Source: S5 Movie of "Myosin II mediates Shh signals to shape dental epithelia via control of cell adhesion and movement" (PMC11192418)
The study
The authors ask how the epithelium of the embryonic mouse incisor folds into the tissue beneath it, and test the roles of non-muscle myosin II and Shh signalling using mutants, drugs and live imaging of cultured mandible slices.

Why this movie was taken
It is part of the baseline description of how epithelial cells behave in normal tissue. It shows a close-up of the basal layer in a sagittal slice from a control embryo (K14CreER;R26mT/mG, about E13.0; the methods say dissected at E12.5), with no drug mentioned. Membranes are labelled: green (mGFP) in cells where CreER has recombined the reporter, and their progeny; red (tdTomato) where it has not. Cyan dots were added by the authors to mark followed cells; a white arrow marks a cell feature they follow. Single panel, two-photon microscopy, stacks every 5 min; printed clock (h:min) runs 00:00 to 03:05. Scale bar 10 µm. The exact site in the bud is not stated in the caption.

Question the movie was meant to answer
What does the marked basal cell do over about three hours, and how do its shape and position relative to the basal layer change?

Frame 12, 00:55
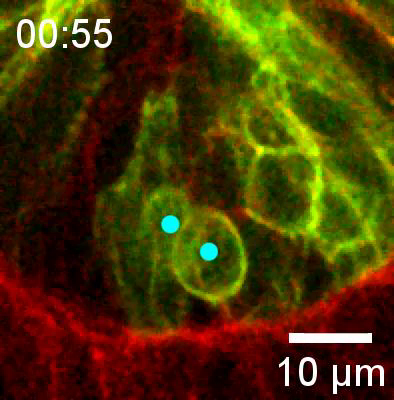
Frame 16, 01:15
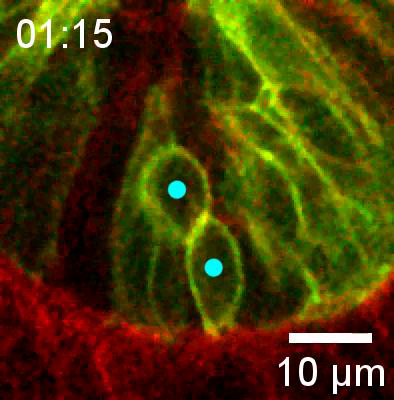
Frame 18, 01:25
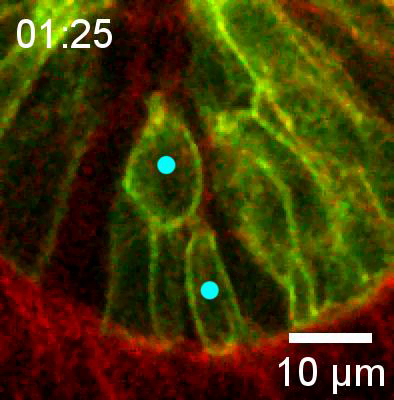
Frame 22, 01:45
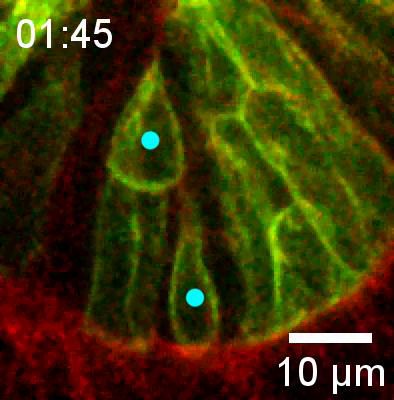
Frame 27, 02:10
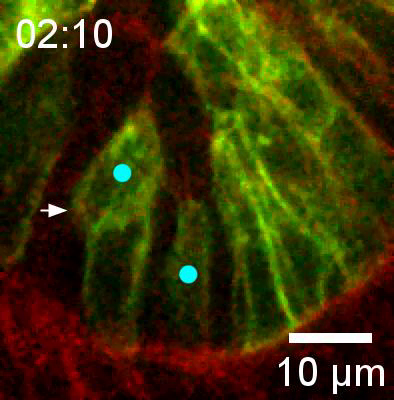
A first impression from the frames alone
One daughter leaves the basal side, passes over a tall basal neighbour and re-enters at a different site from its sister. Seen: the upper daughter's underside reaches about 18 µm from the border by 01:45. A corner on the side away from its sister then leads a return, and by 03:05 its flank runs to the border about 14 µm from the sister, with other tissue between them. Inference: each such division could exchange basal neighbours and scatter a clone along the layer, a cell-rearrangement route that could spread the bud epithelium. The authors' arrow shows they followed this return, so the event itself is probably known to them; the overstepping of a neighbour and its consequence for rearrangement deserve measuring. Final contact is dim, and a thin process may have persisted out of plane.

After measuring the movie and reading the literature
Newborn tooth cell re-enters away from its sister
In one filmed division in a cultured mouse tooth bud, one of two newborn sister cells rose above its neighbours and after about two hours settled back onto the base of the tissue some 14 to 17 micrometres from its sister, although whether the sisters were truly separated in three dimensions cannot be seen.

What cannot be tested comes first: the claim needs 3D basal footprints and a count of many divisions, and only one plane of one event is available. The clone-scattering idea is therefore untested, and the small count I could make is against it being usual: 1 of 7 basal pairs looked at ended apart, and 1 of the 2 followed to a new foot.

The event is real. Tall basal cells round up to divide, and a daughter displaced upward must join the upper layers or return. Here the marked cell divides obliquely at about 00:50 (11° to 35° between the dots), partly in depth. One sister stays low. The other rises until its underside is 18.5 µm from the border at 01:45, sitting in this plane on two green neighbours. The corner furthest from its sister then leads downward past the neighbours' left edge: 11.5 µm from the border at 02:05, 7.3 at 02:15, 2.5 at 02:45, contact by about 02:55. The foot ends 17 µm from the sister's dot; the dots are 13.5 µm apart.

Several measurements weaken the reading. Green signal here halves over the last ten frames while the right side loses less. The neighbours' bases fade after about frame 30 and the sister's foot earlier, so the feet are never all seen together. The kymograph's border trace failed over part of the landing strip. The neighbours' left edge became brighter relative to the interior after division, as a retained process would make it, though its absolute brightness did not rise. With 3 µm steps, a route around the neighbours or a sister contact in depth remains open.

In the other movies, S3's upper daughter sends a foot down its sister's flank and stays adjacent. S2's stays suprabasal. S4's two apex pairs stay next to each other while both are marked. S1's do not return within its span.

The authors report the return: the S5 caption calls it re-integration and says the arrow tracks the protrusion, and the text says both daughters remain basal. Fig 5 and S6 Fig do not show it. The nearest paper I opened found that about 30% of sisters in intestinal organoids separate, 12.9 µm apart, with neighbour exchange; others describe wedging by tall neighbours, protrusive reinsertion and basal exchanges. What is left as new is a single tooth-bud example in which one sister leaves and takes about two hours to return.

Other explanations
(1) A thin basal process persisted and the daughter slid back along it (about 25%). For: a retained endfoot predicts planar correction of oblique epidermal divisions; intestinal mitotic cells keep processes; the neighbours' left-edge/interior ratio rises from about 0.7-1.2 (frames 6-13) to about 1.35-1.7 (frames 15-26), which a process would give. Against: absolute edge brightness does not rise (about 45-60 at frames 6-14 apart from 68 at frame 14, and about 34-60 at frames 15-26), so the ratio rises because the interior dims, and the edge stays below the inner membrane. No positive control for so thin a process, so the test is weak.
(2) The daughter went around the neighbours in z, not over them (about 35%; still compatible with separation). For: it is dim at 00:55-01:10 and the tall neighbour tips at frames 8-15 are replaced in-plane by the daughter. Against: its underside sits flush on the neighbours at frames 18-24.
(3) The sisters touch in another plane (about 25%); not testable on one plane.
(4) Tracking swap or pure focus artefact (about 5%). Against: the outline is continuous at frames 16-36.

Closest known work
Nearest: PMC5702049 (Carroll 2017; opened passages). Intestinal organoids: about 30% of sisters separate, 12.9 µm apart versus 6.0 µm when adjacent, with neighbour exchange; asymmetric basal tethering, one sister may take the mother's place. Same: outcome and distance. Differs: tissue, sample size, speed.
PMC6023609 (McKinley 2018; opened passages): organoids and early mouse embryo; tall neighbours wedge between apically displaced daughters (31/50 divisions), protrusive actin-dependent reinsertion, predicted for elongated epithelia. Differs: both daughters regain the base within about 4 min of each other; here one stays low and the other takes about 2 h.
PMC12324399 (2025 preprint; opened passages): reinsertion brings basal neighbour exchange in about 73% of divisions, sister separation in about 9%.
PMC6959978 (opened passages): retained endfoot and planar correction in epidermis; basis of rival 1.
PMC4760321 (molar placode, vertical stratifying divisions): abstract opening only. Packard 2013 (ureteric bud): not opened, known only as cited in checks.
Left as new: one example in a tooth bud with slow, one-sided return.

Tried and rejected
Tests the claim needs and that could not be run: 3D basal footprints (only one plane is released), the frequency of sister separation in a proper sample, and comparison with myosin II or Shh perturbation (S7-S11 not opened; their captions describe tracking of posterior and suprabasal cells, not basal divisions).
Test run with a weak result: brightness of the neighbours' left edge for a retained process; ratio rose, absolute signal did not, no positive control.
Test run, partly failed: automatic border tracing on the left, so gaps were read by hand.
Came out against generality: no separation in S1-S4.
Searches for the ureteric-bud and salivary-gland primary papers did not find them.

